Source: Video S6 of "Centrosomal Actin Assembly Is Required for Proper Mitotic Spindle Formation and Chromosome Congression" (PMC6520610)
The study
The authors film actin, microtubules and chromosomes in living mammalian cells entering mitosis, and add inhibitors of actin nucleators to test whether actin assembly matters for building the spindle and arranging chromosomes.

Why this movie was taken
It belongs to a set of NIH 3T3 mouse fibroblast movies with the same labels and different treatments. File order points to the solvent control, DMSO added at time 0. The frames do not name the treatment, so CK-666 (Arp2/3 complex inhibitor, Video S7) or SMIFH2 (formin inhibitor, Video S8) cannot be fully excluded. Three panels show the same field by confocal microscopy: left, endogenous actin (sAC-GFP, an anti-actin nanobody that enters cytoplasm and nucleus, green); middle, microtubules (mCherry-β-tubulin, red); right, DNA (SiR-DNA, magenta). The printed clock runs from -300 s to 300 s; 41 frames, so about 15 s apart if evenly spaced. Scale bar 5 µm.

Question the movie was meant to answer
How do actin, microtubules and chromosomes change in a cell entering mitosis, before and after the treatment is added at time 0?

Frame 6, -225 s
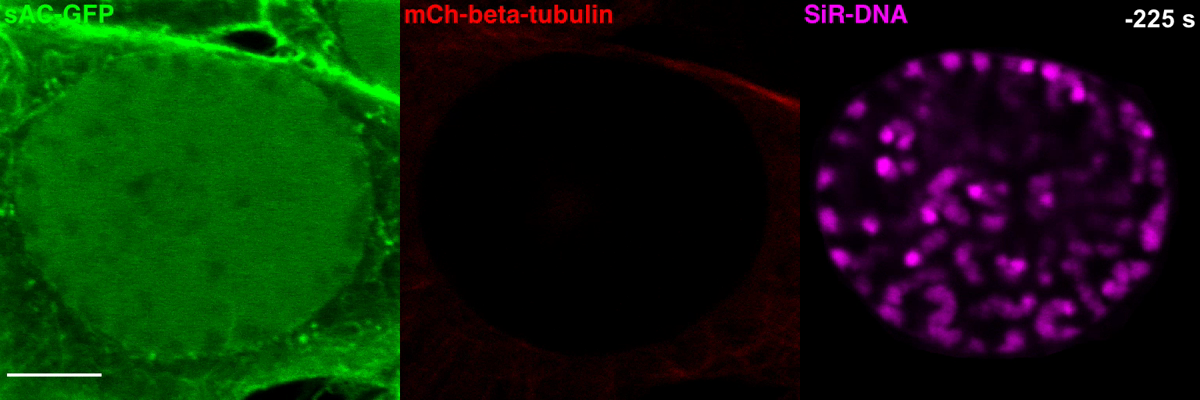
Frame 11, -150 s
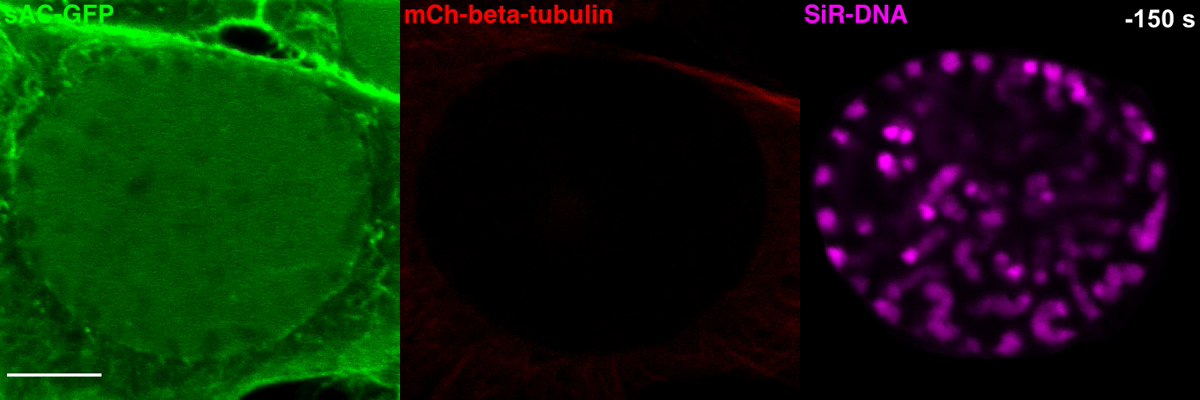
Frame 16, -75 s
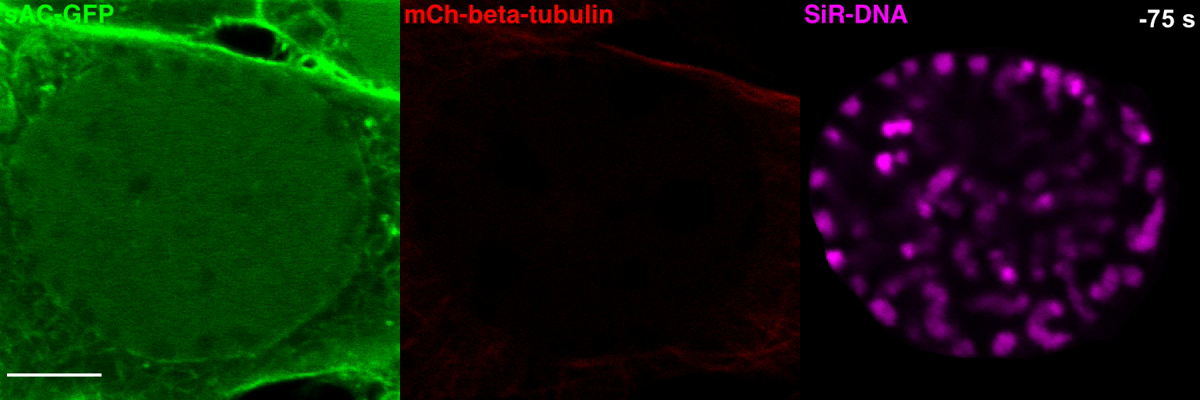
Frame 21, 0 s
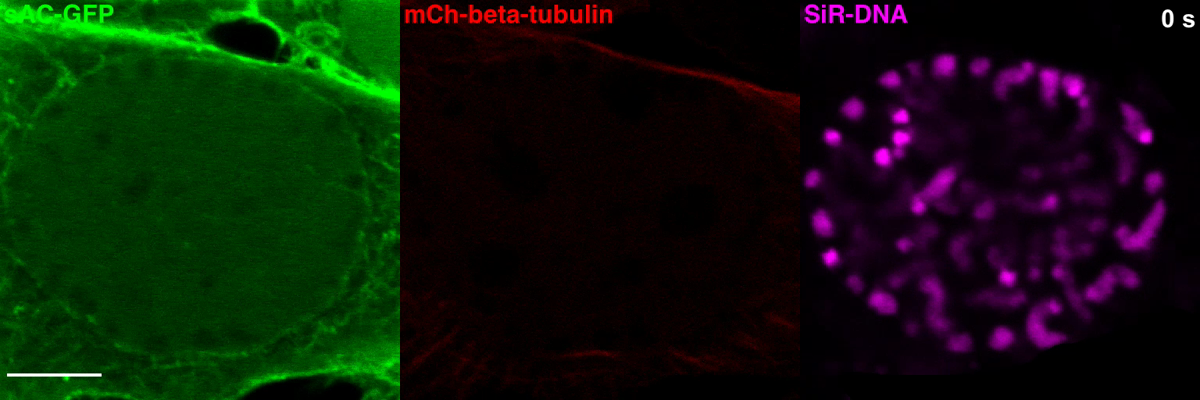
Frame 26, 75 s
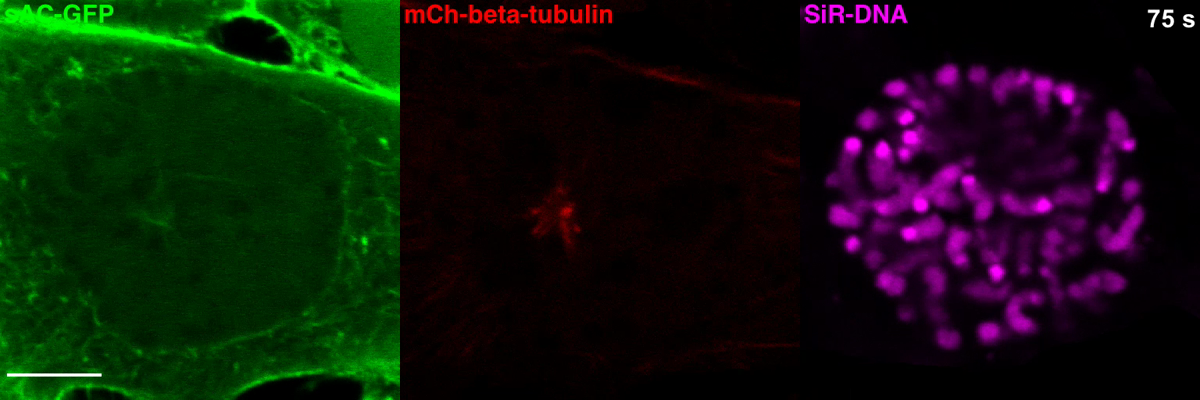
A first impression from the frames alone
A pair of bright, probably pericentromeric foci swings nearly a quarter turn before any aster is in view. In the SiR-DNA close-up, two bright foci less than about 1 µm apart lie side by side at -75 s, are oblique at -60 s, and by -45 to -15 s stand end to end with a third focus, forming an arc. The pair's axis turns by very roughly 80-90 degrees in 30-60 s, while most other chromosomes stay in place. The turn falls within the period of tubulin influx and precedes the aster in this plane. The arc borders one of the tubulin-poor areas. In mouse cells ribosomal DNA lies near the centromere on several chromosomes, so these could be nucleolus-linked chromosomes released or pulled as a nucleolar remnant changes. Early capture by an unseen microtubule, a push from a transient actin filament, or a twist out of the focal plane are alternatives.

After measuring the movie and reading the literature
Two chromosome spots turn beside a nucleolus-like area
In one mouse cell entering mitosis, one pair of neighbouring bright DNA spots turned in the image by about 67 degrees in 45 seconds while nearby spots hardly turned; what moved them was not tested.

What could not be tested comes first. The movie is one optical plane with no centromere or nucleolar marker, the foci are saturated, and no drug was given before the event. Whether the turn is a real rotation in space, and what drives it, is therefore open.

What is seen. In one mouse fibroblast entering mitosis, one pair of bright DNA foci 0.8 µm apart swings from 10° at -75 s to 85° at -15 s, 67° of it in 45 s. It is 1 of 28 close pairs; the next largest turn is 21°, and the whole chromosome set rotates 0.6°. The image changes sharply only around the pair, so field-wide drift or refocus is not the cause. The observation stands.

What the first reading missed. The swing is the quick part of a slower drift from at least -120 s to about +75 s. An arch of DNA joins the foci for the first nine frames and then fades, so they may be two limbs of one bent chromosome. And an aster is probably present, out of focus, from the first frame: tubulin haze sits at the nuclear centre close to where the aster later appears.

What may cause it. I favour a local tumble beside a probable nucleolar remnant, at only about 45%. The foci move oppositely and their projected spacing shortens then lengthens. One focus nears the tubulin-poor area, 0.76 to 0.26 µm. Against this, the other moves away, 0.81 to 1.35 µm, a third stays put, and the area neither shrinks nor turns. A tilt of curved arms through the plane is nearly as likely (35%). Capture by microtubules is less so: one focus approaches the aster site but the other recedes, and the haze above background does not rise during the turn. No microtubule or actin filament is seen at the pair, though brief or single filaments could be missed.

Repeats. None in 2 informative movies, each one drug-treated cell. Automatic hits there (1 of 106 and 3 of 83 windows) looked like peaks within one blob or curved chromosome, a judgement made by eye.

Known ground. The paper's examined text, Figures 1-3 and methods do not mention it. Chromosome motion before microtubule contact is described in PMC13258745, and early barrier loss with nucleolar remodelling in PMC8823707. What remains is a single measured turn: ordinary for the stage, cause untested. A fast z-stack with markers, with and without nocodazole, would decide.

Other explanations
Apparent turn from curved arms shifting in depth through one optical plane: about 35%. For: single plane, arch fading, saturation; nothing here excludes a local tilt. Against: both foci stay bright; no wider change at those frames.
Early microtubule capture from the out-of-plane aster: about 12%. For: tubulin is entering (nuclear mean 4.0 to 7.1, frames 16-20); A nears the aster site, 5.43 to 4.79 µm. Against: B recedes, 5.09 to 5.64 µm; both stay 4.2-5.7 µm away through frame 28; the central haze above nuclear background is flat (4.1 in frame 15, 4.5 in frame 20) and rises only from about frame 23; no microtubule seen at the pair. Unseen single microtubules are not excluded.
Nucleolar release or collapse: about 4%; area does not shrink.
Actin filament push: about 3%; single-frame streaks occur elsewhere in the nucleus in frames 15 and 20, none seen at the pair; 15 s sampling could miss a brief one.
Whole-nucleus rotation, drift, identity swap: about 1%.

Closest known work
Nearest: PMC13258745 (opened, passages): kinetochores tracked from envelope breakdown; Phase 1 before microtubule contact, then fast poleward motion. Same: chromosome motion before visible capture. Differs: human cells, peripheral and polar kinetochores moving inwards, no paired local turn described in the passages read.
PMC6634967 (opened, passages): actomyosin on envelope remnants gathers chromosomes largely without microtubules; collective, human cells.
PMC8823707 (opened, passages): early loss of nuclear barrier, chromatin release and nucleolar remodelling in chicken cells; no single-chromosome tracking in the passages read.
PMC5832872 (opened, passages): HeLa rosette formation when both poles lie on one side; matches the later rosette, not the turn.
PMC8786303 (opened, passages): Ki-67 review; no local turn.
PMC8015717 (abstract only): nucleoli tethered to individual human chromosomes.
Left as new: only one measured local turn of one pair, cause unknown.

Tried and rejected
Global rotation (0.6°). Field-wide refocus at frames 16-20 (rejected); strong refocus or rearrangement does come after frame 22. Search over all close-pair windows: 3 of 52 in this movie exceed 45° and all are A-B; 1 of 106 in mmc8 and 3 of 83 in mmc9, so raw rates do not set this movie clearly apart until crops are inspected by eye. Pairs leaving the plane are not counted. Discarded: crops in a check (swapped coordinates) and the automatic aster peak there (fell on the cell edge). Literature: nine searches, not exhaustive.

